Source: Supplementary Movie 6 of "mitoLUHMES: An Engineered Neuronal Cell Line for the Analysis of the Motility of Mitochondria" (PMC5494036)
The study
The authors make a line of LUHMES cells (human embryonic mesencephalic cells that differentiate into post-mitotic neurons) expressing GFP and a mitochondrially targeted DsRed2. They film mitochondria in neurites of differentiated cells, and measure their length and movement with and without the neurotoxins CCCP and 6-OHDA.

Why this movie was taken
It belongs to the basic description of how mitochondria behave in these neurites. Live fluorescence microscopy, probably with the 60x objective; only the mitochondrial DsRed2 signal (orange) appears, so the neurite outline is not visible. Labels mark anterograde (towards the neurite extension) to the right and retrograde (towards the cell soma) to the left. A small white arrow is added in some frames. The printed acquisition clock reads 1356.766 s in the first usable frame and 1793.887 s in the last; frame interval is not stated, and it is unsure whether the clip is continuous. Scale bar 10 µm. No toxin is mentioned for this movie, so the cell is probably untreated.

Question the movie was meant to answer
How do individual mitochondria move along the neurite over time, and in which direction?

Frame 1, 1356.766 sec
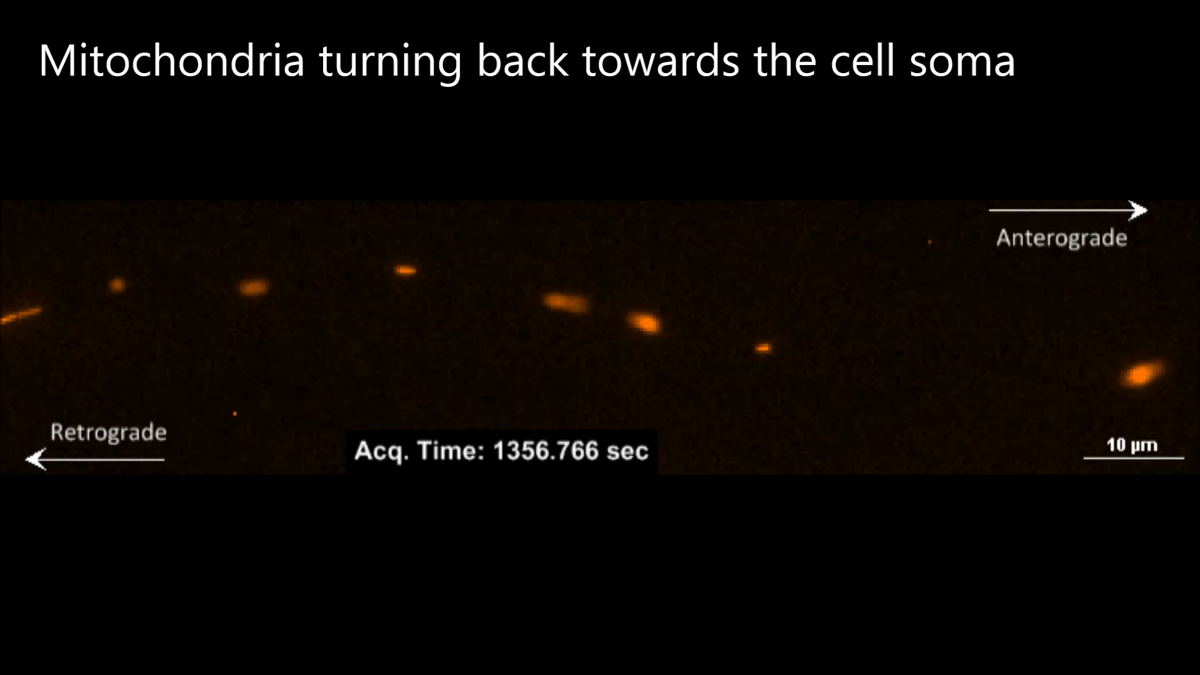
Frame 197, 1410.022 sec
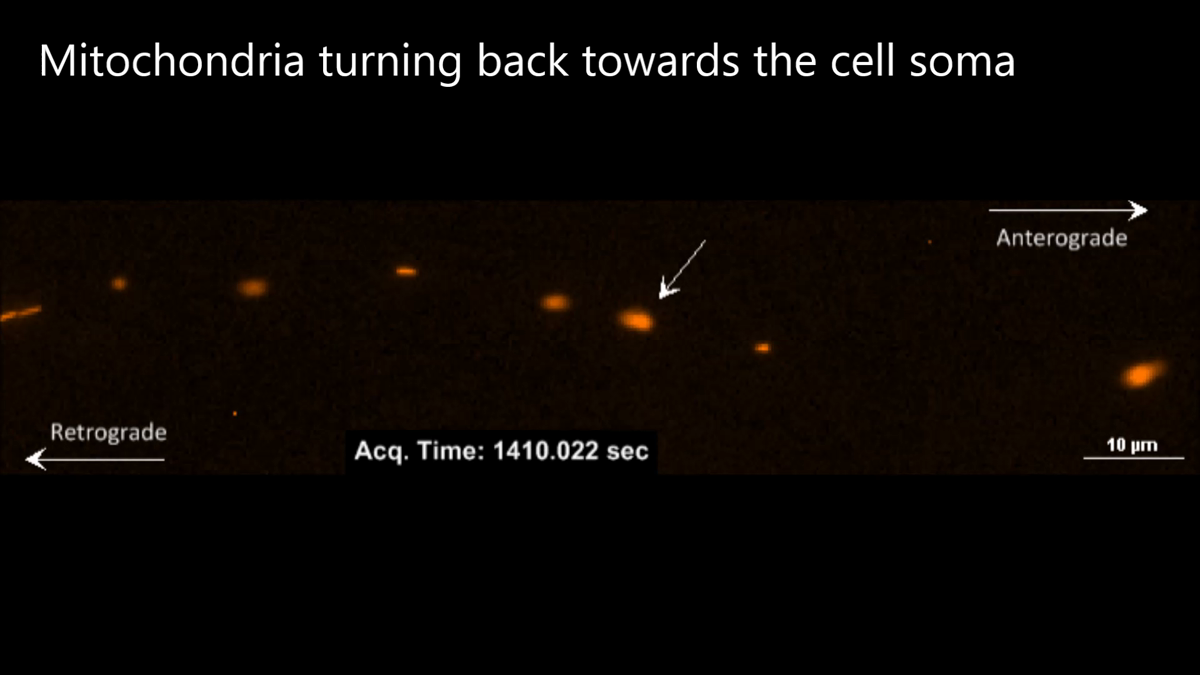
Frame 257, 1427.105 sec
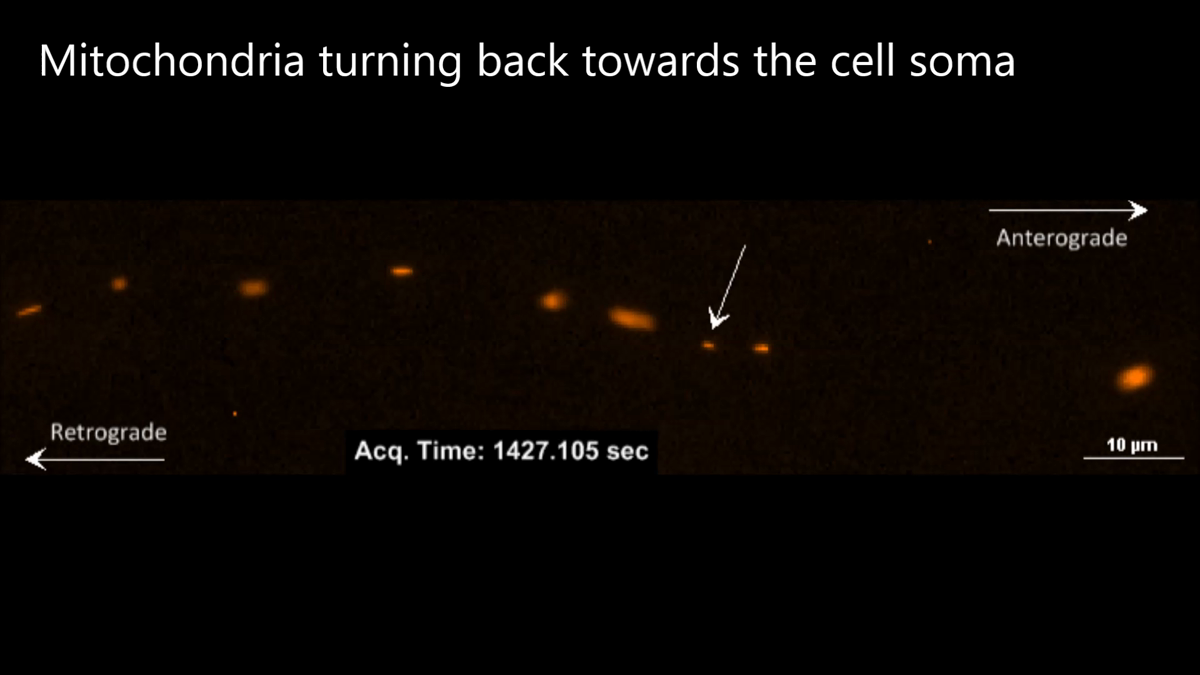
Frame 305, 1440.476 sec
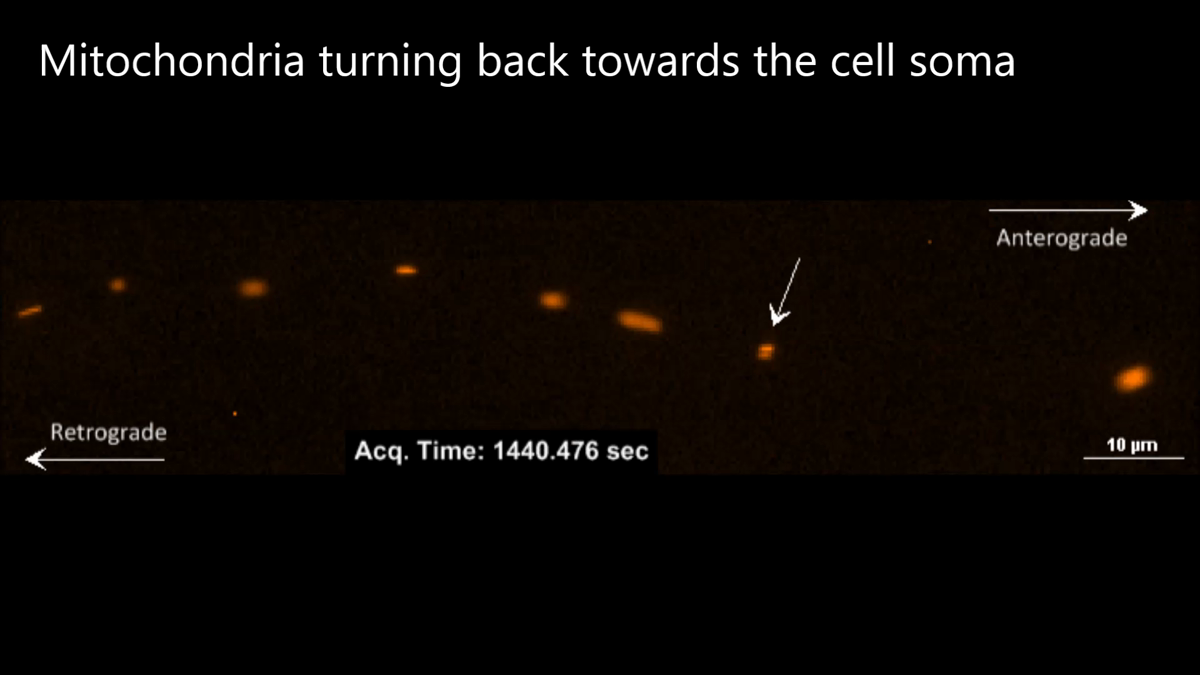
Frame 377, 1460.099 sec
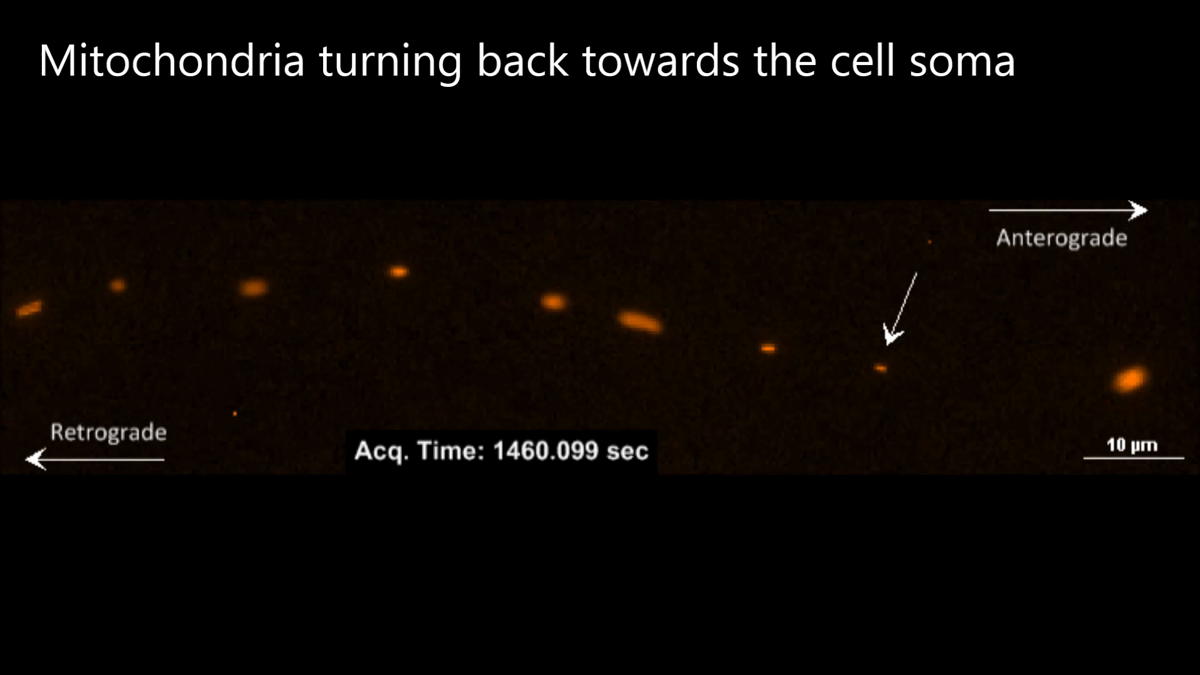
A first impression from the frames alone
A compact resident becomes permanently longer and dimmer as the small visitor leaves. Seen: the resident is short and bright while the small mitochondrion is merged with it (about 1390-1410 s). It is clearly longer and less intense by 1417-1427 s, when a small body leaves distally, and stays long to the end of the movie. Per the notes, length rises from about 2.5 to 3.6 µm with little change in total DsRed2. Later passes, including by a larger rod, leave no comparable change. Inference: a transient membrane or matrix connection may have been pulled on as the visitor left, or removal of an anchor may have let the resident spread. A third option is purely geometric: a rod tilted out of the focal plane was laid flat by the passing organelle, which would also conserve signal and lower peak brightness. None of these is established.

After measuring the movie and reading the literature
A parked mitochondrion lengthens during a visit
In one human neurite, one parked mitochondrion (or unresolved pair) became about 60% longer and dimmer while a small travelling mitochondrion was alongside it and left, and stayed long for six minutes; this happened in one of three passages, and whether the visitor caused it is untested.

The tests that would settle the cause cannot be run here: there is no z-stack, no matrix photoactivation and no motor or tether perturbation. What follows is one event at one resident in one neurite. Lasting lengthening followed one of three passages at this resident, and none of three at a small neighbour.

The shape change itself is real. For the first 25 s the resident is compact and bright, 2.4 µm at half height; after the visit it is 3.8 µm with about 30% lower peak line density, and it stays near that length for six minutes. Total DsRed2 is unchanged within a few per cent, although clipping makes the early values lower bounds.

The sequence differs from the first reader's account. The resident was compact before the visitor came, not only while merged. Contact began at about 1386 s. From about 1398 s the unit moved toward the soma, and from about 1406 s the proximal end went on while the distal end nearly stopped. About 60% of the lengthening preceded the visitor's emergence at 1416 s, with 1-2 px uncertainty because the visitor lies inside the outline. A departing visitor towing its neighbour should have moved the distal end outward; it did not.

Tilt is unlikely: nearly 3 µm of depth would be needed, yet the width is uniform along the body before and after. Net matrix transfer is not supported: the visitor's apparent loss of signal recurs at the same places on its return, so it is focus. Equal exchange remains possible.

What remains is an in-plane rearrangement, one mitochondrion stretched or two slid apart; the fits do not decide. A motor pull and the visitor's causal role are inference. Against causation, five of six counted passages changed nothing lasting, the clipped far-distal resident fluctuates in apparent length, and it and the cropped left-edge resident also changed in the same interval; a small body left the far-distal one near 1415 s. For it, three well-resolved neighbours held constant across the event.

None of five other movies shows a clear repeat; the one usable, Movie 4, hints at the opposite, compaction. The paper reports stops at stationary mitochondria and suggests kiss-and-run, but not this shape change in the passages read; both lengths are ordinary in its Fig. 5. The nearest paper opened describes reversible shortening and re-elongation of axonal mitochondria. What is left as new is a lasting elongation coinciding with a visit, seen once.

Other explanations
1. Spontaneous or neurite-wide change coinciding with the visit: ~17%. For: the far-distal resident's apparent length varies without lasting relation to passages (2.26 -> 2.7 -> 1.95 -> 2.67 µm, clipped), and both it and the cropped left-edge resident changed between the 1392-1400 s and 1421-1440 s bins; a second small body left the far-distal resident near 1415 s. Against: three well-resolved neighbours (x~252, 555, 765) changed by 0.1 µm or less between those bins.
2. Visitor towed the resident as it left (first reader's lead): ~8%. For: contact and overlap in time. Against: lengthening began ~10 s before exit and the end that moved went the opposite way.
3. Tilted rod laid flat: ~8%. For: conserved signal, lower peak. Against: 3.8 µm seen as 2.4 needs ~2.9 µm of depth (inference), yet width is uniform end to end and nearly unchanged. No z-stack, so not absolutely excluded.
4. Fusion then fission with net transfer: ~7%. For: the authors' kiss-and-run suggestion, ~30 s overlap. Against: visitor and resident totals unchanged. Equal exchange cannot be excluded.
5. Clipping: hides the true early peak but does not create the change in length at fixed threshold.

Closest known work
Nearest opened: PMC4802380 (passages): single axonal mitochondria shorten and re-elongate during spontaneous redox events. Same: length change of one axonal mitochondrion. Different: reversible, with a redox sensor, no visitor. Left as new: a lasting elongation coinciding with a visit, seen once.
PMC5494036 (source, opened): same cells and movie; stops and suggested kiss-and-run, no shape change reported.
PMC13131547 (passages opened): simulation in which collisions deform flexible axonal mitochondria; same is encounter-related deformation, different is a jamming model without such an observation.
Not opened, abstracts only: PMC4705540 (stationary and moving Drosophila axonal mitochondria fuse and divide), PMC3359327 (fusion followed by fission in HeLa/MEF), PMC10011603 and PMC8319186 (opposing motors).
Only six searches were made, so absence from print is weakly supported.

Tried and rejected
Visitor losing half its signal to the resident: first seen (~22k before, ~11k after), rejected because the same values recur at the same positions on the return pass. Tilt: rejected as main cause by width along the axis. Exit towing: rejected by edge timing. Two bodies versus one stretched body: unresolved. First Movie 4 kymograph used a wrong line; redone in a check. The 'small' and 'far' box sums in checks were unreliable and not used. Measurements against a visitor-caused reading: no lasting change in 5 of 6 passages, length changes in the far-distal and left-edge residents in the same interval, opposite sign in Movie 4.

